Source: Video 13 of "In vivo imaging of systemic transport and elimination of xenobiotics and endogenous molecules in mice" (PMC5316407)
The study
The authors set up two-photon microscopy of the intact liver, kidney and intestine of living, anaesthetised mice, to follow the transport of fluorescent compounds and to image immune cells that can influence transport in inflamed tissue.

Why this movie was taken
It belongs to the immune cell part, where the liver is damaged physically with high laser intensity. The mouse is a LysM x mT/mG reporter: cells that express LysM (macrophages including resident Kupffer cells, monocytes, and granulocytes including neutrophils) carry membrane eGFP (green); membranes of other cells, such as hepatocytes, carry tdTomato (red). Blue is probably the nuclear dye Hoechst, but this is not stated for this movie. The orange-yellow dots and any white signal are not explained. Single panel; the white circle marks the region hit by the laser, 6 min into the recording. The printed clock runs from 0 to 120 min, 480 frames (about 15 s apart, calculated). Scale bar 50 µm.

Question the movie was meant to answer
How do the green cells behave, inside the circle and around it, before and after the laser damage?

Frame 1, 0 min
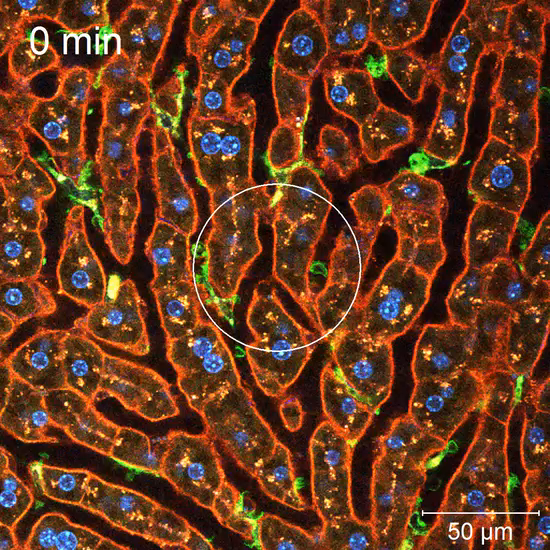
This is intact liver before injury. Hepatocytes, outlined by membrane tdTomato, form plates one or two cells thick, and several have two nuclei, as is normal in mouse liver. Between the plates run sinusoids, dark because the blood is unlabelled. Their flow normally brings hepatocytes solutes to take up, process and return to blood or secrete into bile. The orange-yellow dots cluster inside hepatocytes, in places in rows along the middle of a plate, so they are probably autofluorescent lysosomes or lipofuscin near bile canaliculi.

LysM-eGFP marks the myeloid cells. The branched cells stretched along sinusoid walls and across junctions are most likely Kupffer cells, resident macrophages placed to sample passing blood. A few small ring-shaped cells, about 7 µm across, lie in the sinusoids and are probably neutrophils or monocytes; eGFP alone cannot tell these apart.

The laser will injure the circled tissue at 6 min, testing whether resident macrophages react in place and whether mobile leukocytes gather there. For now the circled hepatocytes have continuous membranes and the sinusoids are open. The circle holds one elongated Kupffer-like cell, a round cell in a sinusoid and part of a branched cell at its border. The eGFP cells are scattered across the field with no clustering at the target, which is the baseline for judging recruitment.

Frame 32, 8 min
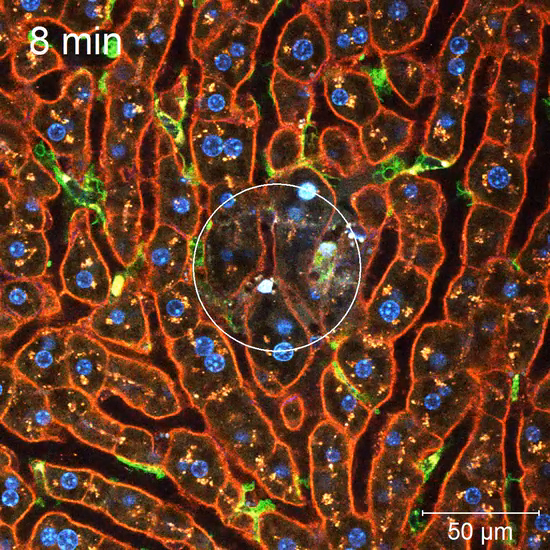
The laser has killed or severely damaged the circled cells within minutes, but myeloid recruitment has not begun. Before the hit, the Kupffer-like cells held their places while small LysM-eGFP cells came and went in the sinusoids. The round cell in the target stayed for several minutes, changing shape, so it was adherent or crawling rather than carried by blood.

At 6 min the circled hepatocytes abruptly lose most tdTomato and many of their granules. The Kupffer-like cell keeps only remnants at the edge, and the round cell is replaced by a bright, irregular body that still carries some eGFP, so the hit probably killed resident myeloid cells too. Bleaching contributes, but debris and distorted borders indicate real damage. By 8 min the central sinusoid has narrowed to a slit, probably squeezed by swelling hepatocytes. An intensely stained nucleus at the margin suggests condensed chromatin or extra dye entry through a leaky membrane. White bodies are probably coagulated, autofluorescent material, and haze in the adjoining sinusoid may be leaked contents or stalled plasma.

Hepatocytes just outside keep continuous membranes, but the cytoplasm of one on the flank already begins to dim, so the source of damage signals may reach slightly past the circle. Nearby eGFP cells shift shape slightly, without clustering.

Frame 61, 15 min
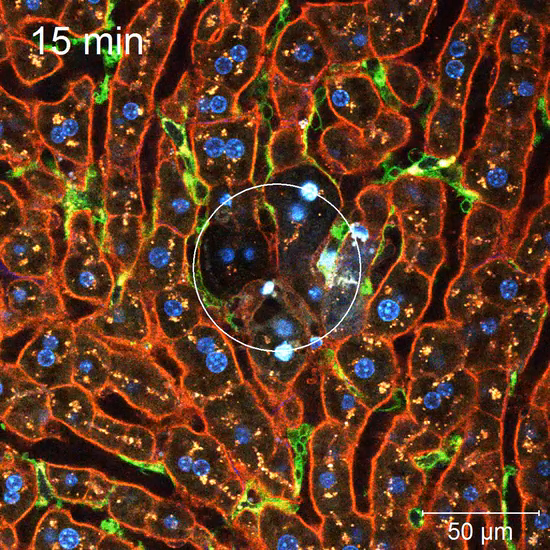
The first myeloid cells are now entering the injury, four to nine minutes after the hit. From about 10 min, a small LysM-eGFP cell near the branched Kupffer-like cell appears to move along the sinusoid, reach the wound edge and, by 15 min, press against the eGFP-positive debris inside. Its roughly 25 µm path in 5 min suits crawling, not carriage by blood. A second cell lingers in the sinusoid alongside the circle, and a thin eGFP profile appears in the squeezed central sinusoid. More ring-shaped cells line nearby sinusoids, while the branched cells largely hold position. These arrivals are probably neutrophils, perhaps guided by ATP, formyl peptides or chemokines, none of which is visible here.

The hepatocytes keep deteriorating: two turn dark as cytoplasmic signal and granules fade, one of them extending beyond the circle. A hepatocyte lying just outside the flank darkens too, losing about half its cytoplasmic signal since the hit while the surrounding tissue barely changes. Damage is therefore spreading past the target. This supports leaky, dying cells over bleaching alone. Slight focus shifts make nuclear brightness less reliable.

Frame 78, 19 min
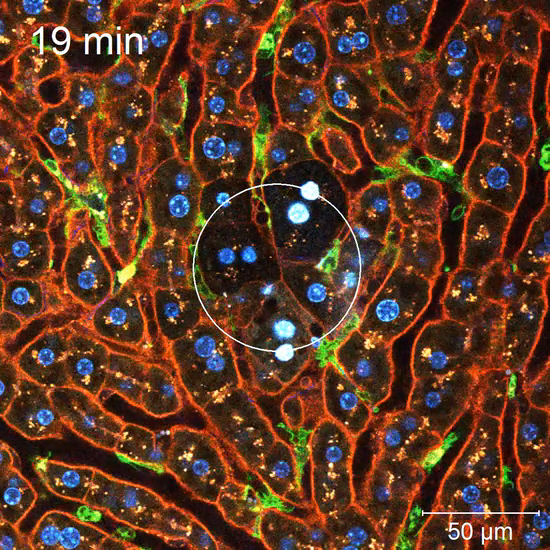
Myeloid cells now converge on the wound along the sinusoids. From about 16 min, a LysM-eGFP cell in the sinusoid leading to the circle stretches and advances steadily, covering some 20 µm in two to three minutes and stopping just short of the border, with a second cell farther back in the same vessel. About 8-10 µm/min is a crawling speed, probably neutrophil migration along endothelium. On the opposite side, eGFP cells gather into an irregular mass at the wound edge, against the tip of an elongated eGFP cell that has lain there since before the hit. The cell that lingered alongside the circle slides along its vessel and is gone by 17 min as this mass grows, so it may have joined it. The cell at the debris stays, while branched Kupffer-like cells mostly hold position.

In the dead zone, two nuclei look intensely stained while those outside do not, supporting dye entry through leaky membranes or chromatin condensation. The dark binucleate hepatocyte's nuclei do not brighten comparably, so damage differs between cells. Only a few dim granules remain in it. The hepatocyte just outside the flank keeps darkening, although its nucleus still looks normal.

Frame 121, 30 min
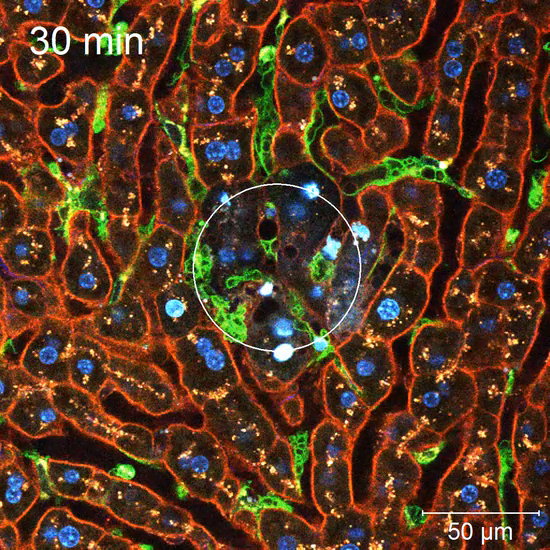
Myeloid cells now cross from the sinusoids into the dead tissue. The LysM-eGFP cell waiting at the border passes into the circle along the squeezed central sinusoid by about 23 min, then spreads with ragged edges into dead hepatocyte territory by 26 min. On the flank where the Kupffer-like cell lay before the hit, eGFP cells thicken from about 20 min into a continuous band along the margin, and from 28 min one extends across the dark binucleate hepatocyte. Loss of intact membranes probably removes the barrier that had confined cells to vessels. Ring-shaped cells also crowd two feeding sinusoids, suggesting sustained recruitment, probably of neutrophils; the branched Kupffer-like cells farther away mostly hold position.

Dead hepatocytes break down further as their borders blur. Two intensely stained nuclei look dimmer, but focal drift explains this as well as nuclear dissolution would. Beside the eGFP cell at the debris, strongly stained material may be released DNA; uptake is not shown. A round, dark space in the central sinusoid swells to about 9 µm, perhaps a fluid-filled bleb.

Outside the flank, the darkening hepatocyte has lost more than two thirds of its cytoplasmic signal by 24 min. Its nucleus then brightens abruptly between 26 and 28 min. That order fits slow leakage or metabolic failure followed by sudden dye entry or chromatin condensation, so this cell is probably dying, although its membrane still looks continuous.

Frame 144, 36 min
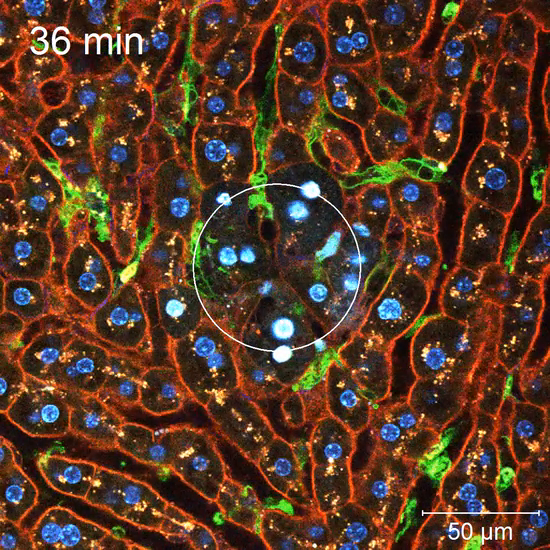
Myeloid recruitment continues through separate sinusoids while the band of cells already on the flank breaks up. By 33 min a LysM-eGFP cell, or small group, appears just ahead of the cells in a feeding sinusoid and advances about 11 µm toward the wound in under a minute. It slows and by 36 min lies stretched against the injured border. This fast approach followed by slowing fits neutrophil crawling, then probably local arrest by damage cues. More eGFP cells also gather in a vessel farther away.

At the flank, the band loosens by 33 min, with eGFP cells scattered across the dead binucleate hepatocyte, and most of its lower part has emptied by 34-35 min, before the focal plane jumps. These cells really left the plane, by moving inward or to another depth. The first flank gathering is thus short-lived.

In the jumped plane, dead-zone nuclei look compact and intensely stained, the binucleate pair included, so they have not dissolved. The hepatocyte beside the circle keeps its bright nucleus in dark, granule-poor cytoplasm, strengthening the case for delayed death.

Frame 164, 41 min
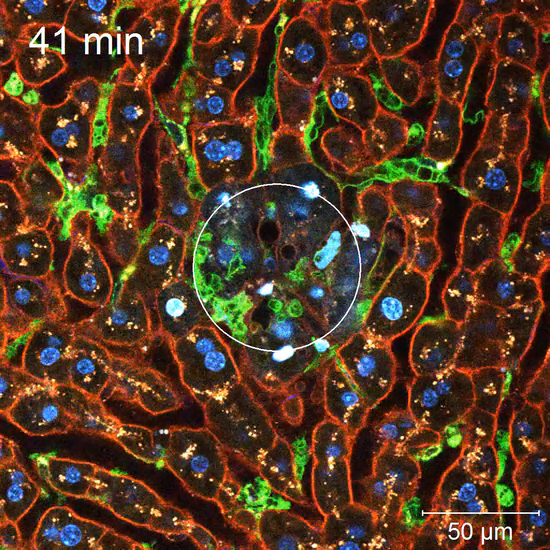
The dead zone is turning from a target that myeloid cells approach into a site where they accumulate. When the earlier plane returns at 37 min the flank is still nearly empty, so the band had truly dispersed. From then LysM-eGFP cells build up inside the flank margin again, and by 41 min they form a dense, lobed aggregate covering over 40% of the lower flank. In other injuries, neutrophils swarm this way, with cells that touch necrotic tissue relaying leukotriene B4 [PMC7372224, zebrafish]; that may apply here but is not shown.

In the central sinusoid, a rounded eGFP cell presses against the dark vacuole at 37-38 min, then stretches to about 25 µm as it squeezes past by 39 min, probably a leukocyte entering along the collapsed vessel. The mass at the opposite border thins to strands at a hepatocyte junction by 38 min, and small ring-shaped cells lie beside a dead nucleus inside, but a link between them is not traceable. Branched Kupffer-like cells outside keep their places, so mobile leukocytes probably supply most of the accumulation.

Dead nuclei look dimmer, but the focus has drifted again. The dark spaces in the wound now show tdTomato rims, supporting membrane-bound blebs or vacuoles.

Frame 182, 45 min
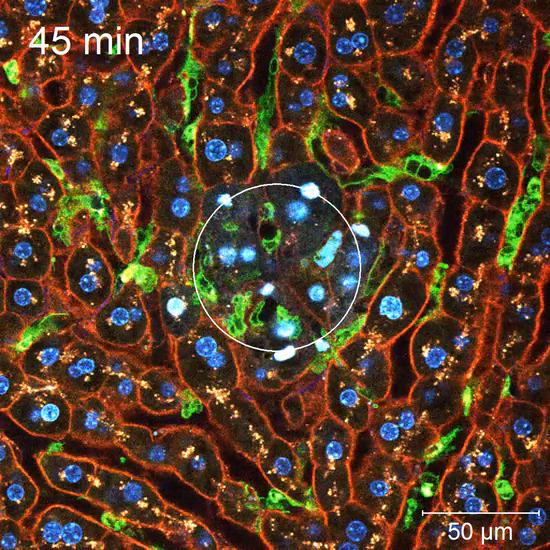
Recruitment now passes over the resident macrophages themselves. A rounded LysM-eGFP cell resting against the large branched Kupffer-like cell stretches into the neighbouring sinusoid at about 44 min. It then separates and crawls some 15 µm in under a minute to the next junction, nearer the wound, where it lies against another eGFP cell by 45 min. That speed and change of shape fit a neutrophil, while the branched body stays behind. Part of what I called one branched cell was therefore probably a docked leukocyte, though contact does not show that the macrophage directed it.

In the wound, the flank aggregate loosens from about 43 min while eGFP cells gather around a dead nucleus and its adjoining vacuole. The shift begins before another focus jump at 45 min, so redistribution inward is likely, but the final sparseness cannot be read as departure. The dead binucleate pair reappears at this depth, so these nuclei have not dissolved. A chain of ring-shaped cells also fills a more distant sinusoid by 44 min, suggesting supply continues.

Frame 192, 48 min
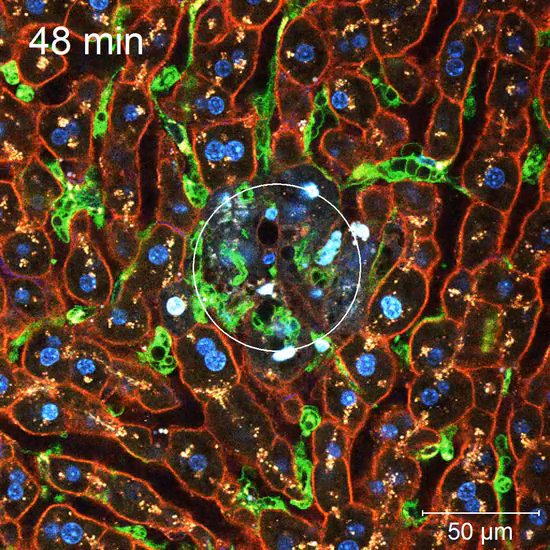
Myeloid cells are spreading through the dead tissue while others keep arriving. In the squeezed central sinusoid, a LysM-eGFP cell elongates to about 25 µm beside the vacuole at 46 min, then slides past it and thins to a strand by 47 min, consistent with a leukocyte deforming to crawl through a tight gap. Next to the binucleate hepatocyte just outside the wound, another cell advances some 15 µm down its sinusoid to the injured border. The cell that had left the branched macrophage crawls on for a similar distance past the hepatocyte with delayed damage and meets another cell beyond it without entering, so not every nearby cell turns inward at once.

Inside, the flank cells again form a dense band reaching the lower vacuole, confirming that the sparseness at 45 min was not departure. Small eGFP rings now appear in the previously emptier half. A curved eGFP cell overlies the dead binucleate pair as its nuclei blur; clearance is possible, but focus drifts too, and uptake is not shown. The branched Kupffer-like cells remain in place.

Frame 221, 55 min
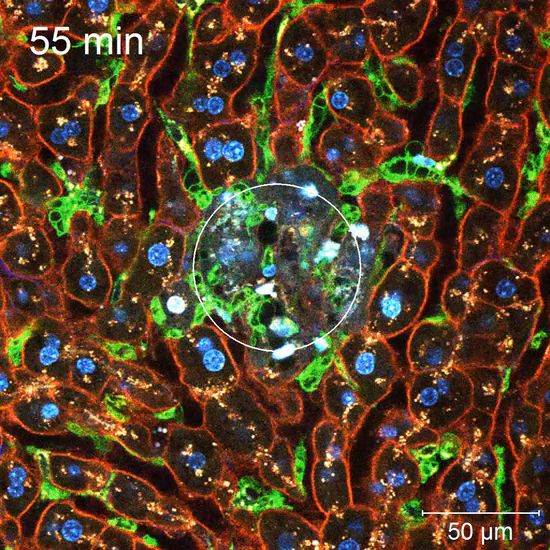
Myeloid cells now close in on a dying hepatocyte outside the circle, so the target has grown beyond the directly hit tissue. At 49 min the LysM-eGFP group just past this cell, beside a second intact binucleate hepatocyte, spreads out and separates. One part stays in the sinusoid, while the other stretches along the delayed-damage hepatocyte by 50-51 min and still hugs it at 55 min, with eGFP on two sides. This hepatocyte's bright, compact nucleus and granule-poor cytoplasm fit cell death, and it probably emits its own damage signals. Engulfment is not shown.

Meanwhile, cells in a feeding sinusoid join into a chain, elongate toward the wound and reach its border by 54 min, having advanced about 20 µm. Inside, eGFP cells still surround the lower vacuole, and one wedges beside the small nucleus in the central sinusoid. The long mass of stained material becomes shorter and ragged from 50 min, possibly as leukocytes pull at it. The sparser centre at 55 min may reflect focus drift. Branched Kupffer-like cells stay put.

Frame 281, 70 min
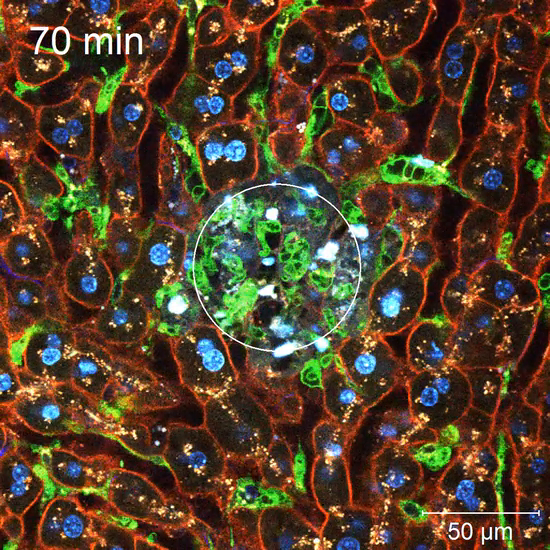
Myeloid cells now occupy the core of the dead zone as well as its margins. Until about 60 min, LysM-eGFP cells lie mainly along the flank and around the lower vacuole. By 62 min more appear in the emptier half, and from 65 to 70 min a tight cluster of ring-shaped cells forms beside the central sinusoid. Surrounding hepatocytes and dead nuclei look largely unchanged, so focus drift alone is an unlikely cause. Cells at two vessel mouths thin out meanwhile, consistent with entry, though some may come from other depths. Clustering in separate foci fits neutrophil swarming.

One cell stretches along the upper vacuole at 65 min and wraps around it as it shrinks, perhaps by deforming or collapsing it. At the dying hepatocyte outside, a cell bridges from the neighbouring sinusoid at 62 min; by 70 min eGFP cells largely encircle its nucleus, suggesting invasion of the corpse.

The long stained mass lengthens again at 57 and 67 min, weakening my earlier idea that leukocytes pull it apart. The branched Kupffer-like cells remain outside.

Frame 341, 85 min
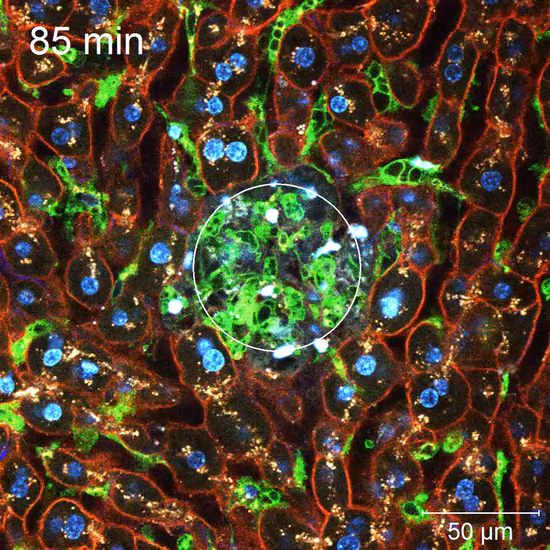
Myeloid cells now fill most of the dead zone, and they keep rearranging inside it. The tight LysM-eGFP cluster beside the central sinusoid breaks up between 71 and 74 min, starting before the plane shifts, so that focus was short-lived. Cells first become denser in the flank half and near the opposite margin from about 75 min. They then spread through the core by 80-82 min, and by 85 min they are packed around the shrinking lower vacuole, eGFP membrane having risen from about a third to nearly half of the circle. Probably they are mostly neutrophils, crawling through softened hepatocyte remains.

Ring-shaped cells at one vessel mouth dwindle to a strand from 75 to 80 min, consistent with entry. At the dying hepatocyte outside, eGFP cells crowd most of the corpse and are densest around 80 min, then become sparser by 85 min. Its compact nucleus remains, so its removal is incomplete and the cells may be moving on. Some eGFP cells in the core overlap yellowish spots, perhaps ingested hepatocyte granules, though overlap does not prove uptake.

The branched Kupffer-like cells change shape but stay outside, and most bordering hepatocytes keep continuous membranes, so the damage remains contained.

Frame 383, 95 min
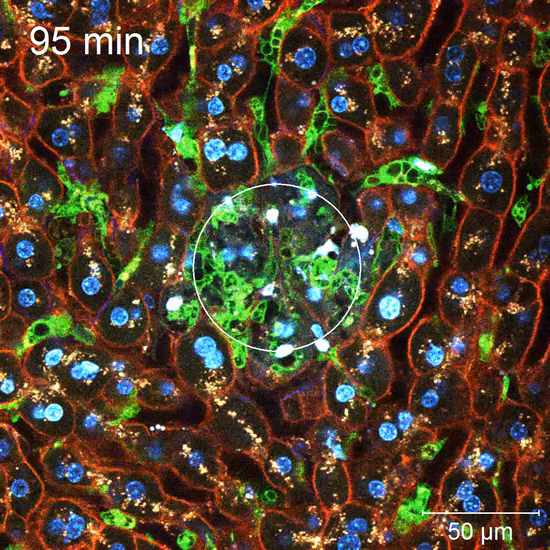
Myeloid cells hold a dense plateau in the dead zone and extend into corpse territory beyond the circle. LysM-eGFP membrane covers roughly 40-48% of the circle from 85 to 92 min, with neither half showing a steady loss, so the earlier growth has levelled off. Ring-shaped cells spread through dead hepatocyte territory just beyond the circle from about 90 min and cover almost a third of it by 94 min, so the cells are exploring the whole corpse rather than only the directly hit part. One stretches outward along the adjoining intact hepatocyte at 92-94 min and then draws back.

The plane drifts from about 94 min and the core looks sparser at 95 min. The dead binucleate pair stands out with fewer eGFP cells around it than at 87 min, when a similar depth was in view, so some local thinning is probably real, but it does not describe the whole infiltrate.

At the dying hepatocyte outside, eGFP cells are few at 90-92 min but gather beside its compact nucleus again by 95 min, so cells leave and return. Cells still line the feeding sinusoids, and the branched Kupffer-like cells remain outside, so no resolution is evident.

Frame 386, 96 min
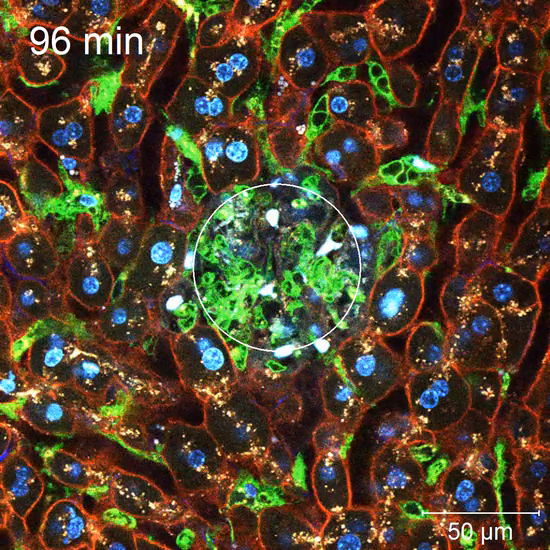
Myeloid cells still pack the core of the dead zone; most of the apparent change in these 45 seconds comes from a jump in focal depth, since nuclei and sinusoids change together across uninjured tissue. At this depth, LysM-eGFP cells form a dense mass through both halves of the former hepatocyte territory, and they keep nearly the same arrangement once the plane settles. The infiltrate is therefore layered, denser here than in the plane seen a moment earlier.

Two findings hold at both depths. The dying hepatocyte outside the circle still has its compact nucleus with eGFP cells beside it, so its clearance remains incomplete, and most bordering hepatocytes keep continuous tdTomato membranes, so the damage stays contained.

After the jump, one eGFP cell in a sinusoid well away from the wound shifts several micrometres toward another within about half a minute, fitting leukocyte crawling. Leukocytes thus remain mobile outside the wound.

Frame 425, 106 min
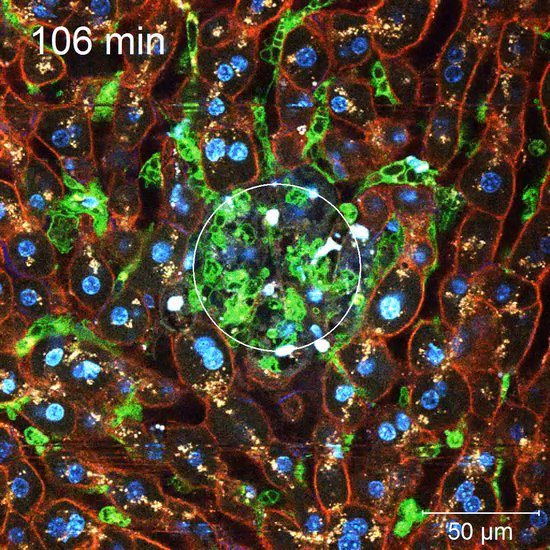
Myeloid infiltration has reached a plateau in which cells keep changing places without clear net growth. At comparable depth, LysM-eGFP cells pack the core about as densely at 104 min as at 96 min, but their arrangement differs. Several ring-shaped cells stand beside the central sinusoid at 103 min and have largely dispersed a minute later, which fits leukocytes, probably mostly neutrophils, crawling through the remains. The sparser core at 106 min coincides with another depth change, so it is not evidence of resolution.

At the dying hepatocyte outside the circle, the adjacent eGFP cell is gone by 99 min and has not clearly returned by 106 min, even when the earlier depth does. It has probably moved away, while the compact nucleus stays: contact has not led to clearance. The dead binucleate pair also remains visible, so corpse removal lags far behind recruitment.

Cells still line the feeding sinusoids, branched Kupffer-like cells remain outside, and most bordering hepatocytes keep continuous membranes.

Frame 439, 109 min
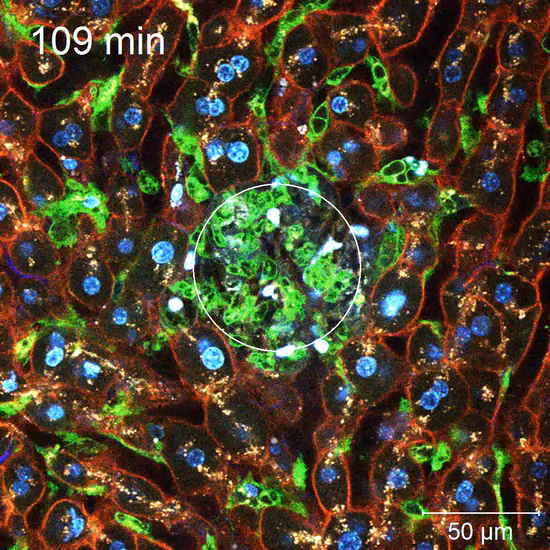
Myeloid cells keep turning over inside the dead zone and are again entering its margin. While the surrounding hepatocytes hold nearly the same depth, from 106 to 108 min, a LysM-eGFP cell rounds up beside the central sinusoid, then stretches into a narrow streak within about a minute. That pace fits a leukocyte, probably a neutrophil, crawling through softened remains. Where the sinusoids beside the intact binucleate hepatocyte open into the wound, ring-shaped cells appear in dead tissue just beyond the circle by 108 min and form a band by 109 min, consistent with continuing entry, although the plane shifts just as the band fills out. The corpse beyond the opposite border also holds a growing group of ring-shaped cells.

At the dying hepatocyte on the flank, eGFP membrane reappears beneath the compact nucleus by 108 min, before the depth changes, and remains afterward. Visits are therefore repeated, though the nucleus persists and uptake is not shown.

The much denser core at 109 min largely coincides with a depth shift, so the plateau still stands.

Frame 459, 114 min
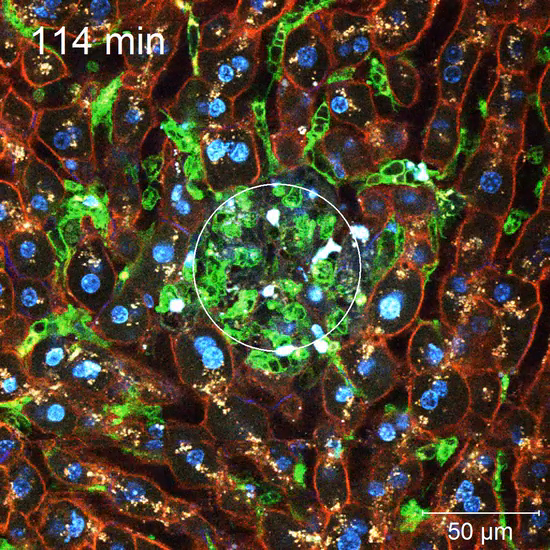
Myeloid cells are opening a gap within the packed dead zone while their neighbours stay dense. From 110 to 113 min, as surrounding hepatocytes hold nearly the same depth, LysM-eGFP cells thin out beside the middle of the central sinusoid and remain crowded along the flank. One eGFP cell beside the gap is replaced by smooth, bright beads 3-5 µm across at 112-113 min, possibly a leukocyte breaking up, though no death marker reports this. The gap is probably local turnover, not resolution; the final change in hepatocyte nuclei marks another depth shift.

The band I took for continuing entry is short-lived. Its cells form a clump extending into the circle by 112 min, then the strip near the vessel mouths becomes sparse again, consistent with moving inward, though they cannot be followed individually. The corpse beyond the opposite border instead stays about one-third covered by eGFP cells.

At the dying flank hepatocyte, eGFP cells crowd around the compact nucleus again from about 110 min and keep changing position, yet the nucleus persists. In a nearby sinusoid, a ring-shaped cell joins a stationary one between 113 and 114 min, after moving roughly 10 µm, so leukocyte traffic continues outside the wound. Branched Kupffer-like cells remain there.

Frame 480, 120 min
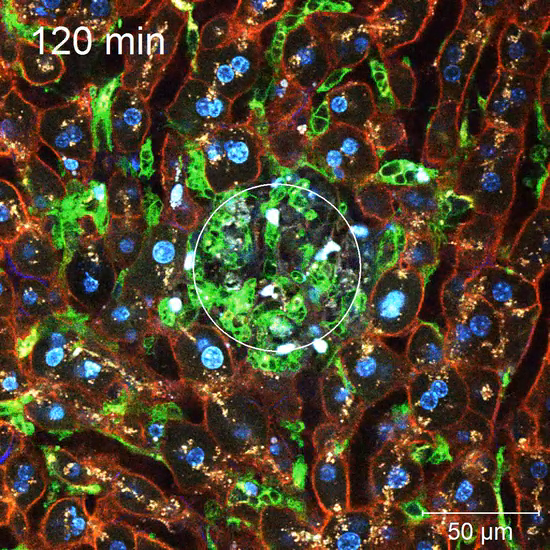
Myeloid cells are still busy at the end of the recording, nearly two hours after the hit, with no sign of resolution. The gap beside the central sinusoid widens by 115-116 min, partly refills by 117-118 min and opens again by 119 min at similar depth, supporting continual rearrangement over departure. A LysM-eGFP cell in that sinusoid then elongates to about 18 µm by 120 min, though focus jumps just then.

Outside, a ring-shaped cell crawls about 10 µm down a sinusoid in three minutes, then narrows between hepatocytes. Beside the intact binucleate hepatocyte, an eGFP process arches across a vessel junction at 119 min and a cell appears in the neighbouring sinusoid at 120 min, possibly the same one. Such traffic need not lead into the wound.

At the dying flank hepatocyte, eGFP cells circle the compact nucleus without removing it. Intensely stained remains also persist in the core, while most bordering hepatocytes keep continuous membranes: recruitment is strong and local, but clearance is unfinished.

